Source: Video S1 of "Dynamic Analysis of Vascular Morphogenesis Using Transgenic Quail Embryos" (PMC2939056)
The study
The authors made transgenic quail whose endothelial cells carry a fluorescent nuclear label, and use time-lapse imaging and cell tracking to study how endothelial cells move, divide and assemble into the first blood vessels.

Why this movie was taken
It is the low-magnification, whole-embryo overview. A Tg(tie1:H2B-eYFP) embryo (line ct2) is cultured ex ovo at 37°C, ventral side up in the general protocol. The mouse Tie1 promoter drives histone H2B fused to eYFP, so bright dots are endothelial cell nuclei. Widefield microscope, 5× objective; the caption lists DIC and epifluorescence, but the sample frames show one greyscale panel that looks like fluorescence. Each frame is a mosaic of adjoining fields, so straight seams and brightness steps between tiles are artefacts. The printed clock runs from 0.00 to 44.10 hours over 226 frames (about 12 min apart); the caption says about 36 hours, every 13 min. Scale bar given as 600 "mm", presumably µm. The starting stage is not stated.

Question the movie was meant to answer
Where and when do labelled endothelial cells appear across the whole embryo, and how does their arrangement change over time?

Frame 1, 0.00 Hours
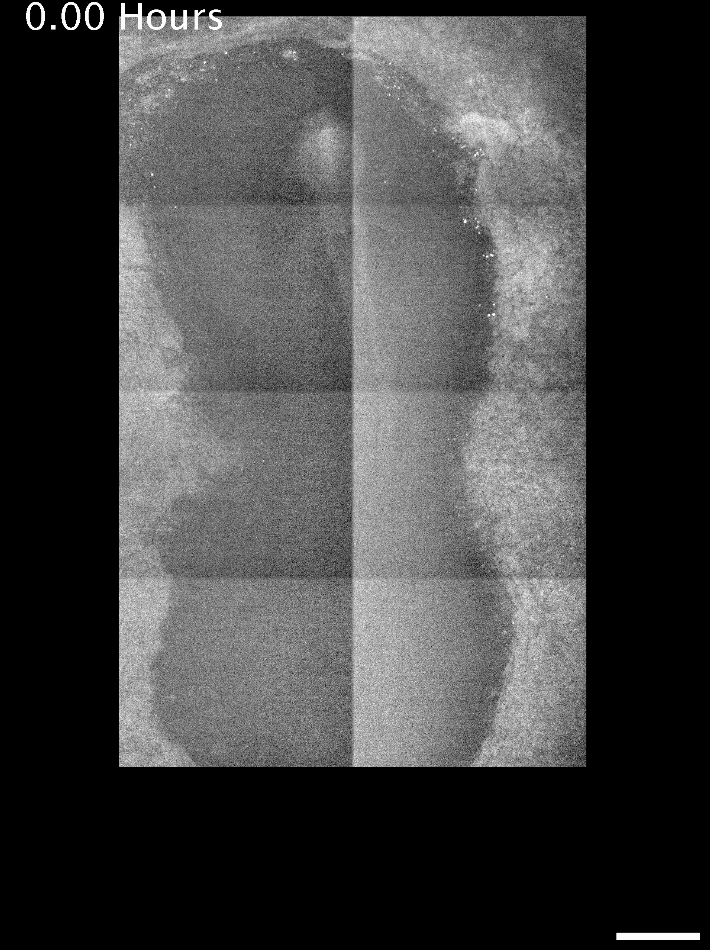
This is a cultured quail embryo at the threshold of vasculogenesis, with few nuclei yet showing the endothelial reporter. The embryo body forms within the thin, translucent area pellucida, ringed by the yolk-rich area opaca, whose diffuse glow is probably mostly autofluorescence. In bird embryos generally, mesoderm leaving the primitive streak produces angioblasts, both in extraembryonic blood islands and within the embryo. VEGF signalling promotes their specification and assembly; they migrate, divide and join into a plexus that is later remodelled into the dorsal aortae, endocardium and vitelline vessels. Tie1 is switched on as cells commit to the endothelial lineage, so H2B-eYFP marks nuclei only after commitment and some delay for the protein to build up. The movie therefore tests where this identity appears and how the cells become organised.

Here, scattered point signals lie along one end of the area pellucida and down one flank, while its interior is almost empty, including the opposite end in the close-up. No cords or network are visible. The broad glow near the dotted end is probably the forming head, making that end anterior. Some dots may be early endothelial nuclei, others autofluorescent yolk or debris; unlabelled angioblasts could already be present.

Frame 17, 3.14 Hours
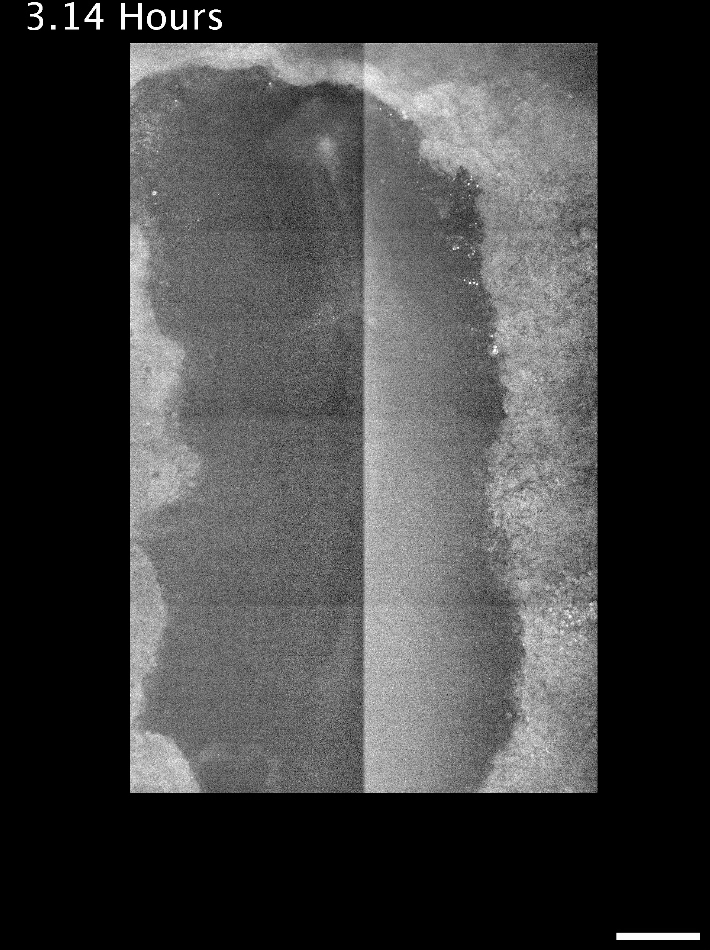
The embryo is lengthening and folding its body while its endothelial population remains sparse. The head glow tightens into a compact focus with fine streaks trailing backward, and a faint chevron appears behind it. This supports the earlier anterior assignment and is probably head folding, with the chevron perhaps the early foregut opening. The head focus also comes closer to the anterior area opaca margin.

The dots along one flank persist as a recognisable group and shift about 200 µm tailward relative to the head, the more anterior ones also moving toward the midline. Their shared drift suggests that tissue movement carries them, though individual migration could contribute.

A cluster of spots emerges in the posterior area opaca on the same side, building up after about 1.5 hours. Its location fits blood islands, where endothelial commitment begins early in birds, but yolk autofluorescence remains possible. Many dots along the anterior margin fade or are lost, so some may not be stable endothelial nuclei. No cords or network are visible yet.

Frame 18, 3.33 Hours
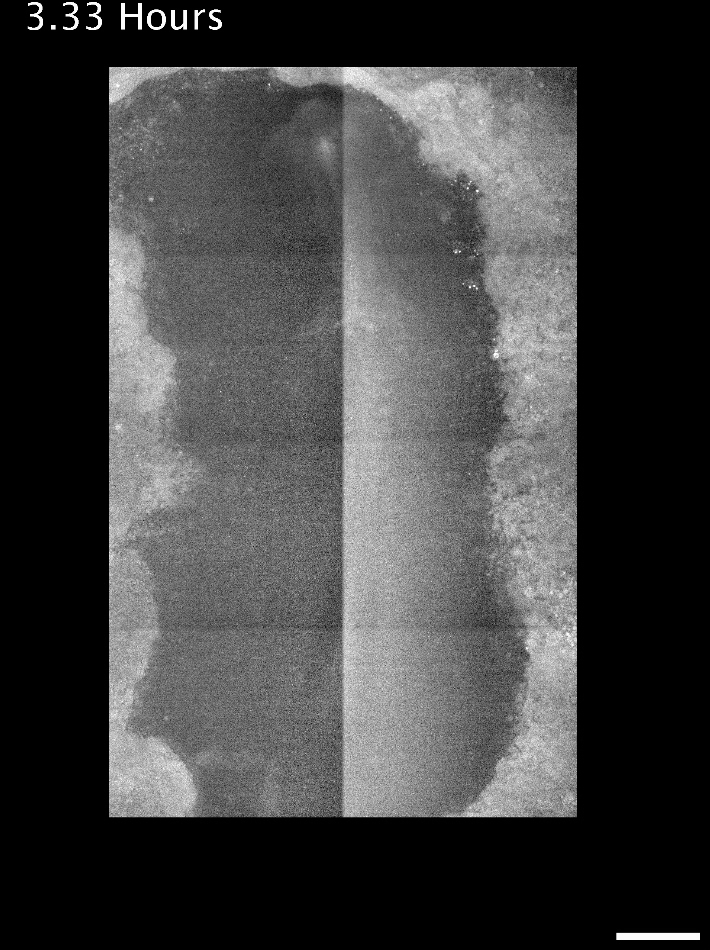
The embryo shows no clear advance in vasculogenesis over these 12 minutes. The imaged field has been repositioned around it, so most of the apparent change does not come from the tissue. The flank dots keep their spacing to one another and to the head focus, so they show no resolvable tailward drift relative to the head. At the earlier average pace that drift would be only about 13 µm, so this neither supports nor weakens the idea that tissue movement carries them. Their persistence does fit discrete cells or particles rather than flicker.

The posterior area opaca cluster now lies against the edge of the field and looks sparser. Because of the cropping, this cannot be read as loss of endothelial nuclei. The posterior area pellucida margins lie slightly farther apart, which could reflect spreading or a mechanical shift during repositioning. The interior still shows no cords or network, and one faint new posterior spot is too isolated to call endothelial.

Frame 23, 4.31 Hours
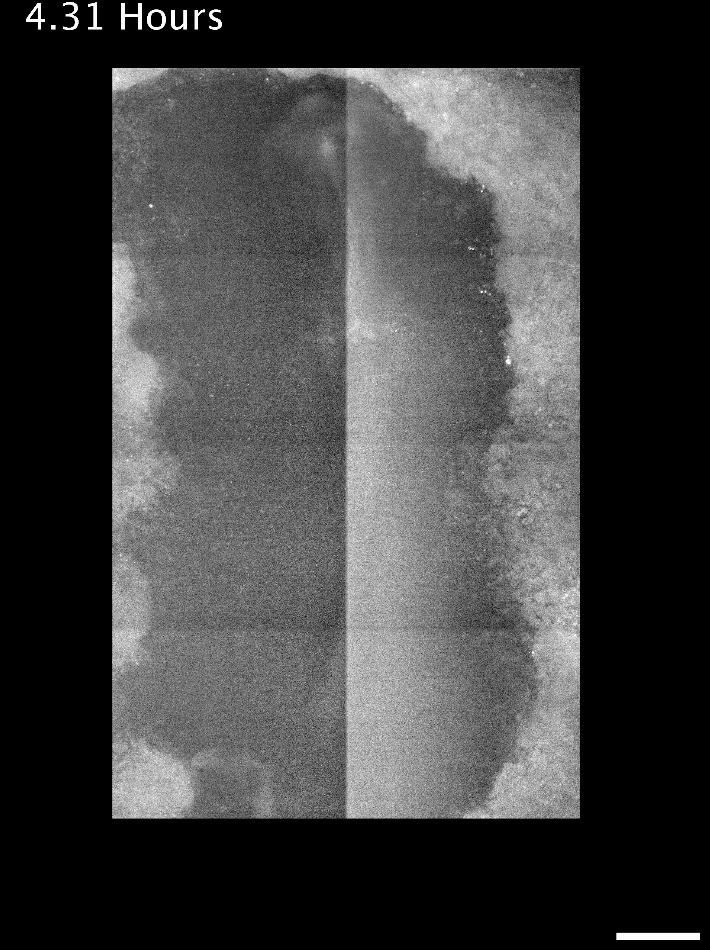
The embryo's area pellucida is widening, and the first candidate endothelial nuclei probably begin to show in its mid-trunk. Both flanks of the area opaca retreat from the midline, so the translucent region gains roughly 150-200 µm in width over the hour while the head focus barely moves. This favours real spreading over the mechanical shift considered earlier. Known contributors in bird embryos are outward pull from the migrating blastoderm edge and loss of yolk from area opaca cells.

The flank dots travel outward by about 60-100 µm, keeping pace with the nearby margin, and the more posterior ones also slip slightly tailward. This strengthens the case that tissue carries them, since the anterior ones had earlier moved toward the midline.

On one side of the mid-trunk a handful of faint points now stand clear of the noise, where almost none did at the start, so a few angioblasts may be switching on Tie1 there. The chevron behind the head shifts slightly tailward, consistent with foregut extension, and specks along it could be early endothelial nuclei, perhaps endocardial. The posterior area opaca becomes more granular, possibly at blood islands, but no cords or network are visible.

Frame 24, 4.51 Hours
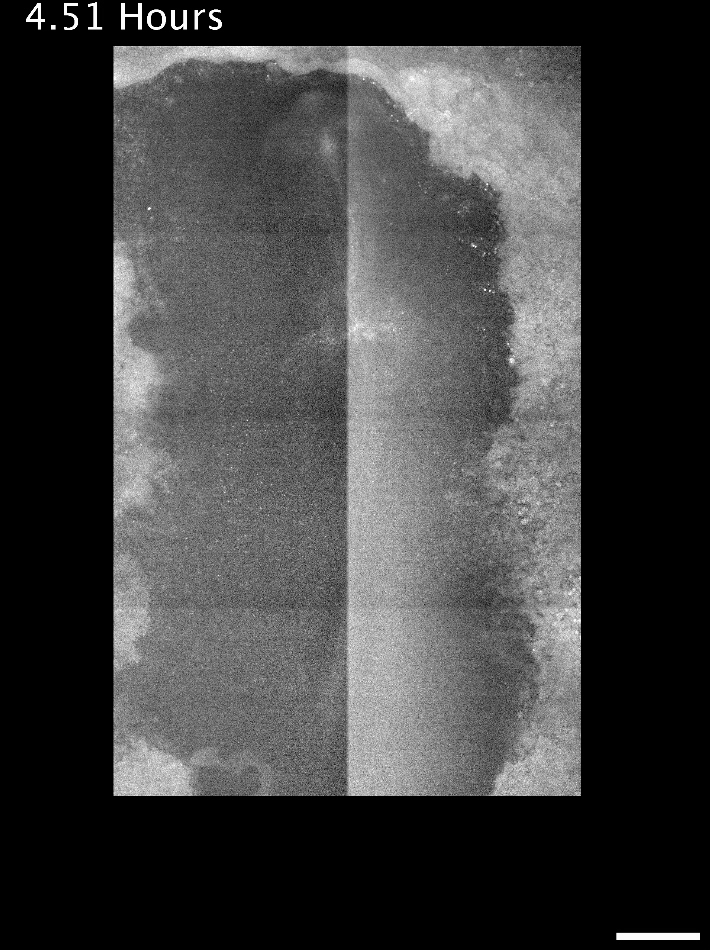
The embryo continues to gain candidate endothelial nuclei in its mid-trunk, as a small step in a gradual rise rather than a burst of commitment. Faint points there have been increasing over the last hour and are slightly more numerous again, while the posterior area pellucida stays empty. H2B-eYFP should accumulate cell by cell, so a steady increase in one territory fits angioblasts crossing the detection threshold there first. Each point is still close to the noise, so single cells cannot be called with confidence.

The chevron and anterior margin also sharpen together as the imaged field is repositioned, and that shared gain may partly reflect better focus. The earlier fading of anterior margin dots may likewise have been partly defocus.

The chevron now reads as a speckled arch crossing the midline. This strengthens the idea of labelled nuclei near the foregut opening, where endocardial precursors gather in bird embryos; foregut autofluorescence remains possible.

The flank dots and nearby margin move outward only about 15-20 µm, consistent with continued spreading but close to measurement error. The head-to-chevron distance barely changes, and no cords are visible.

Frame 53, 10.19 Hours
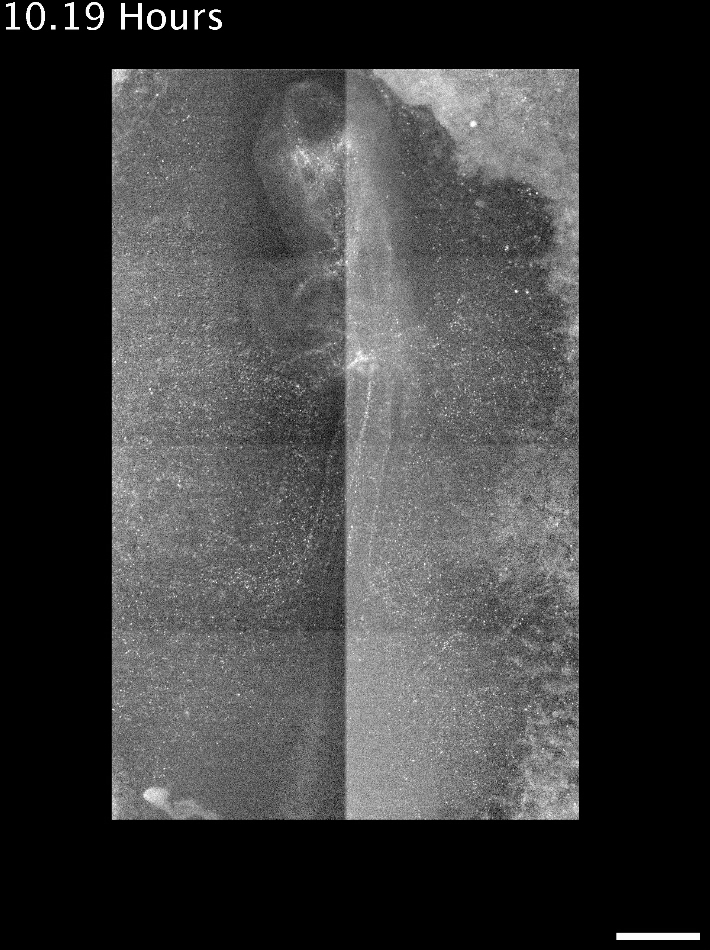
The embryo has entered vasculogenesis in earnest: H2B-eYFP nuclei now populate both flanks, and some form the first cords. On the flank with the clearer background, nuclei keep accumulating in the mid-trunk from the start of this interval, from about 10 to nearly 80 per square millimetre, whereas the posterior area pellucida stays almost empty until about 7-8 hours. Endothelial identity therefore appears in the mid-trunk first and near the tail two to three hours later. The gradual filling of a broad territory suggests that local commitment and reporter accumulation contribute more than spread from one source, although migration and division cannot be excluded.

From about 8 hours, strings of nuclei become visible behind the chevron and lengthen tailward to roughly 1.5 mm, flanking the midline. They are probably the paired dorsal aortae assembling from angioblasts, front to back with the body axis. The posterior midline stays nearly empty; in bird embryos, notochord-derived BMP antagonists help keep the axis avascular.

The chevron narrows into a bright focus, supporting endocardial precursors converging at the foregut opening. Labelled cells also gather in the enlarging head. The early flank dots stay sparse, unusually bright and unconnected, so I now doubt they are endothelial.

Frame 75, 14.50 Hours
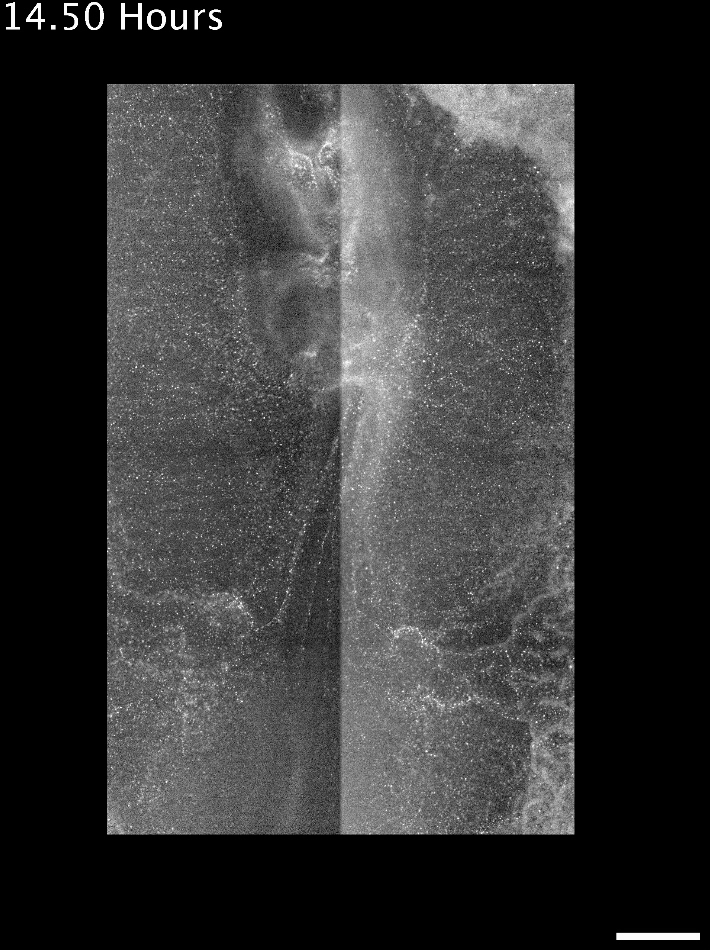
The embryo is linking its axial vessel rudiments to an extraembryonic network. By about 11.5 hours, nuclei at the tail end of one presumptive aorta curve away from the midline; over the next three hours the scattered nuclei beside them condense into an outward tract. A matching tract forms on the opposite flank, and a second appears behind it from about 13 hours, reaching a meshwork of cords at the area opaca. These are probably precursors of vitelline vessels; circulation cannot be judged from nuclei.

Detectable nuclei keep increasing outside the tracts: their density more than doubles in the posterior and far anterior area pellucida and rises less in the mid-trunk. Cells therefore seem to gather into tracts while commitment, division or reporter build-up goes on around them. Thin strings nearer the midline also extend tailward, perhaps as the medial walls of the aortae.

Head nuclei now outline small loops, probably a cranial plexus. Beside the foregut opening, a string of nuclei runs headward on one flank, perhaps an early venous inflow channel. The foregut-opening focus moves slightly tailward and breaks into several foci and an arch, perhaps reflecting endocardial rearrangement, although tissue folding may blur it.

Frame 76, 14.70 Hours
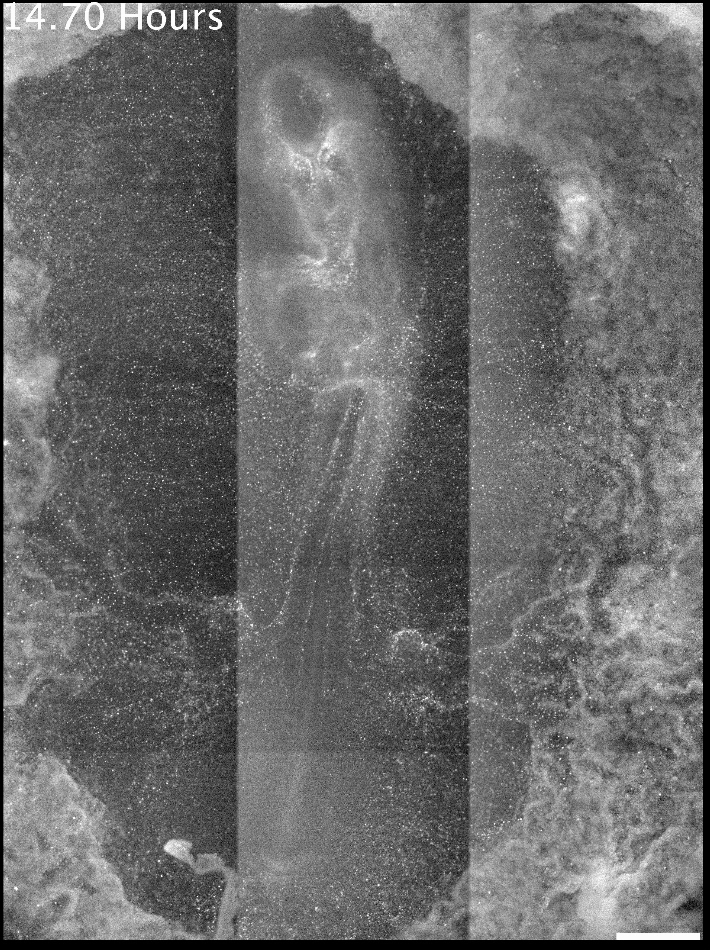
The embryo's endothelial pattern does not visibly reorganise in these 12 minutes. The imaged field has been enlarged, so the newly visible cords and nuclei cannot be read as new vessels or new commitment. The presumptive aortic strands, the arched cluster of nuclei where the first tract begins and the foregut-opening arch all keep their positions.

The wider view does show how far the network extends. On both flanks, tracts run from beside the aortic strands to branching, winding cords in the area opaca. This supports the vitelline-precursor reading and a network with endothelium on both the embryonic and yolk-sac sides. The area opaca's broad bands probably mix plexus with yolk autofluorescence, since few resolve into nuclei.

With the mosaic seam off the midline, strands on both sides of the axis can be traced back toward the foregut opening. This strengthens their identification as paired dorsal aortae. The extra inner strand is probably an aorta's medial wall: in closer views of this quail line, each young aorta is a broad tube with a row of nuclei along both edges.

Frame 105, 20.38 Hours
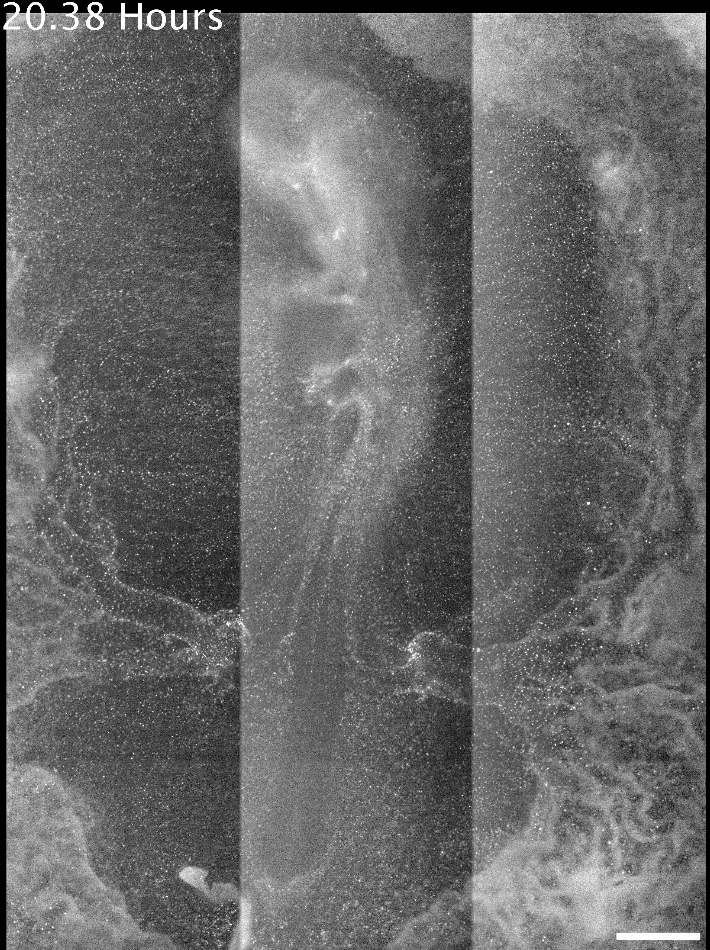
The embryo is consolidating its diffuse plexus into major vitelline routes. On both flanks the two outward tracts converge into a dense, branching bundle, largely by about 17.6 hours on one side. Just behind that bundle, scattered nuclei thin to roughly half by about 18 hours, while the opposite flank keeps most of its nuclei until then. The one-sided thinning supports local convergence, though regression or reporter loss could contribute; the later dimming of nuclei across the area pellucida probably includes defocus. The second tract's inner cluster draws toward the arched cluster, and by the end one outer aortic strand curves outward to meet them, probably forming an aorta-vitelline connection.

In the area opaca, dark branching lanes, some edged by nuclei, become clearer and reach farther headward. They may be widening lumens, perhaps darkened by haemoglobin-rich blood, but gaps in autofluorescent tissue would look similar; flow cannot be inferred.

The head swells and bends sideways, mainly after 18 hours, probably beginning flexure and turning. Its cranial loops blur as tissue leaves focus, so this is not evidence of vessel loss. The foregut-opening arch shifts slightly tailward and tightens into a hook, perhaps as the foregut and cardiac inflow fold.

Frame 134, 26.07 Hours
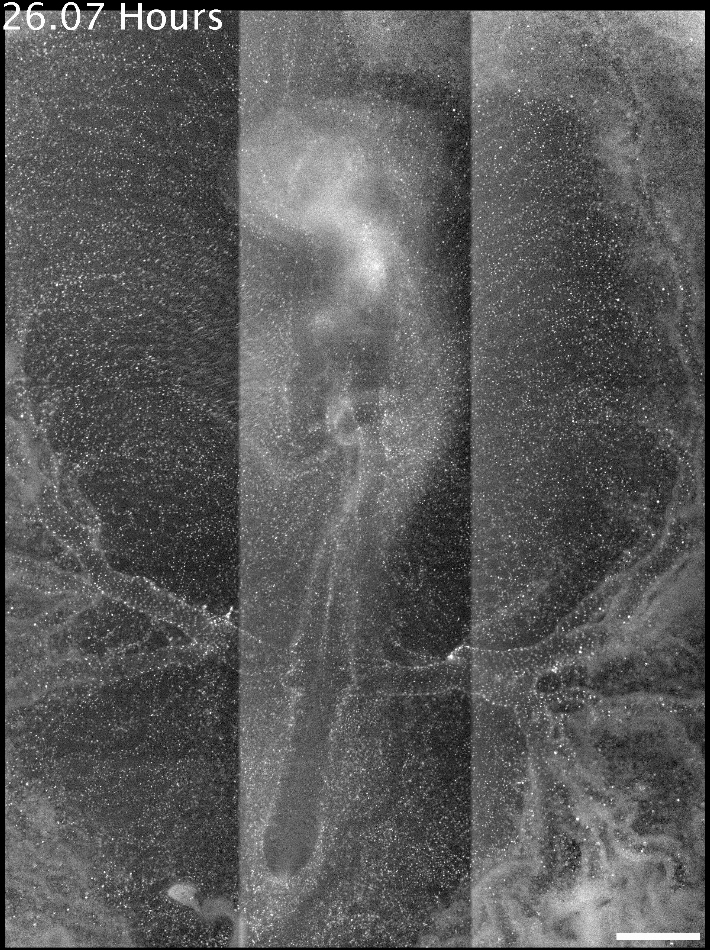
The embryo is turning its vitelline bundles into trunk-like vessels joined to the axial rudiments. On one side, the outer aortic strand and the arched cluster form a continuous route by about 24 hours. Paired rows of nuclei then border a broad channel, suggesting endothelial walls around a lumen. The opposite trunk also narrows and sends a thin strand toward the axis. Where the first trunk branches, dark islands appear from about 21-22 hours, enlarge and become ringed by nuclei, probably avascular tissue left between fusing channels. Fewer, thicker area opaca routes fit plexus remodelling, perhaps flow-driven, although flow is not visible.

Ahead of the trunks, the inner aortic strands give way to one sharp line of nuclei on the axis between two outer rows, as expected if the medial walls of the paired aortae are coming together. Farther back the midline remains dark, outlined by points but narrowing. The foregut-opening hook tightens into a small loop and moves roughly 250 µm tailward, consistent with foregut elongation.

Nuclei across the area pellucida, including behind the trunks, become about twice as numerous or more. Sharper focus may help, but in closer views of this line scattered nuclei belong to a membrane-labelled plexus, so many are probably endothelial.

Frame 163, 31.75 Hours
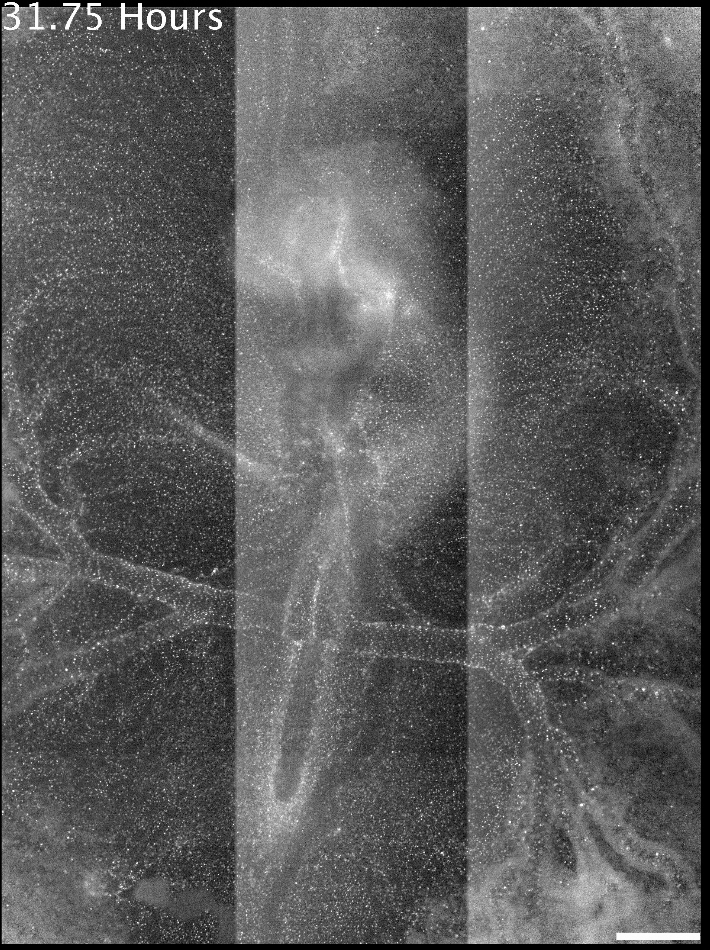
The embryo is refining its vitelline network into large branching vessels while its body bends. Paired rows of nuclei now border channels on both sides up to the axial strands, where only a thin link had marked the opposite trunk. On one side the arched cluster is absorbed into a straighter wall. Small cords are lost and dark islands at the branch points merge into a few broad forks, consistent with channel fusion and pruning, probably flow-driven, though flow is not visible.

The midline line of nuclei ahead of the trunks brightens and reaches their level, about 0.5 mm long by the end. The dark midline behind it roughly halves in width. Both suggest the paired aortae are abutting from front to back; whether their lumens fuse is not resolved.

A strand running outward and headward from the foregut-opening region, faint at the start, is distinct by 29-30 hours. It is probably a vitelline vein reaching the cardiac inflow, though a tissue fold is possible. The hook breaks into foci beside a dark, point-rimmed lobe, perhaps the looping heart.

Head and tail draw about 0.8 mm closer in projection, suggesting flexure and tail folding out of plane. A line of nuclei sharpens in the head, probably a cranial vessel.

